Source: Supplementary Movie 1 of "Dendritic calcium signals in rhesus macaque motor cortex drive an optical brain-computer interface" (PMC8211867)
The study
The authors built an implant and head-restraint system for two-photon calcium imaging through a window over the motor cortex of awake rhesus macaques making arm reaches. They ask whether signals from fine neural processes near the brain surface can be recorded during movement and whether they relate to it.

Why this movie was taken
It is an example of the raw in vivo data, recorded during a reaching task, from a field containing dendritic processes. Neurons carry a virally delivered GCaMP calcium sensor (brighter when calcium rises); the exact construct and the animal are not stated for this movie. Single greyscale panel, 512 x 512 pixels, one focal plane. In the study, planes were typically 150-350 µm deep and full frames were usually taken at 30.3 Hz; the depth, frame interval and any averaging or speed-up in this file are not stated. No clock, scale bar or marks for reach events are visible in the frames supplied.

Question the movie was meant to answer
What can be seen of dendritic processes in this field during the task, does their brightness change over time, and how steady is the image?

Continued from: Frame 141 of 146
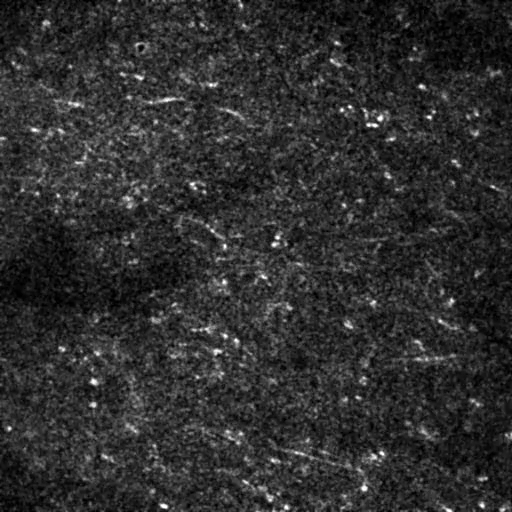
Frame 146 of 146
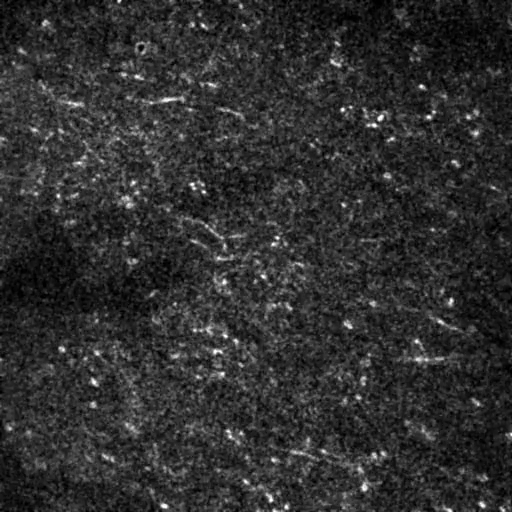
The plane has probably crept in depth once more as the movie ends, returning the central Y. The second arm strengthens from about frame 143 until it meets the arch's downturn at frames 145-146, while a short neurite beneath the arch and the bar at the stub's foot sharpen and the stub itself dims. The Y was also visible around frames 17-21, 59-69 and 107-112, and its repeated return favours a dendritic branch point, though a close crossing still cannot be excluded. A pair of bright puncta nearby dims, a long faint process beyond them shrinks to a short piece, and the lower oblique neurite mostly fades. Such exchanges again argue against new calcium entry.

The beaded neurite holds its plateau and the central dendrite stays near rest, with no second rise. Across the movie, this neuropil gave several candidate calcium transients: the neurite bordering the dark patch with the angled lower dendrite and small arched process, then the central dendrite, then the beads. Behind them, one depth of neuropil came and went at least twice. None can be tied to reaching without reach marks.

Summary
Superficial motor cortex neuropil contains dendrites and axons in which calcium entry, through voltage-gated channels or NMDA receptors, brightens GCaMP until pumps clear it. Two processes overlap across these 146 frames (interval unstated). First, the focal plane moves in depth. Around frames 28-37 and 113-121, and partly at 80-88, the same view returns: of about 450 structures, 210 brighten and 109 dim in both main episodes, and only 13 change oppositely. Repeated losses are hard to explain by calcium alone. Second, some neurites brighten far more than this view explains. The neurite bordering the dark patch rises from about frame 22 to a plateau at 30-36, is half decayed by 43 and near rest by about 60. An angled lower dendrite and a small arched process rise and fall with it, more briefly. A central dendrite with a sinuous presumed branch rises from frame 73, peaks near 83 and is near rest by 103. A beaded neurite appears around frames 117-121, stays bright through 127 and levels off by 134. The spikes or synaptic inputs behind these events were not observed.

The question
The movie answers partly. Thin, probably dendritic processes can be followed without resolved cell bodies, though some may be axons. Their brightness clearly changes: in the dark-patch neurite at frames 22-60, the central dendrite at 73-103 and the beads at 117-134. The first is clearest against depth, because it stays dim when the same view returns at 115-118. Sideways position is steady to about a tenth of a pixel, but the file may have been aligned, so this does not measure the brain's own movement. Each frame also appears to average about eight acquisitions, which hides fast onsets and heartbeat-scale jitter. Depth is the weak point; in mice, axial shifts of a few micrometres alone make small structures brighten and dim (PMC7318612). Without reach marks or timing, no relation to movement can be tested here, although a commentary on this study describes direction-selective responses in about half of such processes (PMC8329299).

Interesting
First, the oblique neurite and sinuous segment brighten together around frames 76-83, with a faint link until 83. This could be a spike or dendritic event shared by sister branches, as is usual in mouse layer 5 tufts (PMC6974354). I am fairly confident of shared activity, less of the junction. A depth stack and fast multi-plane imaging could trace it.

Second, the calcium candidates cluster near the depth excursions, at about frames 33, 83 and 118-125. One movement, perhaps a reach, might both shift the cortex and drive its neurons; or a shift may simply bring active processes into view. Confidence is low. A calcium-insensitive red marker and synchronised reach and breathing records would separate these.

Third, the beads at frames 117-134 may be axonal varicosities, perhaps bringing input into this layer. Confidence is moderate for calcium, because the row was missing when this view appeared at frame 33, but low for an axon, since thin dendrites can also bead. Presynaptic labelling or sparse reconstruction would help.

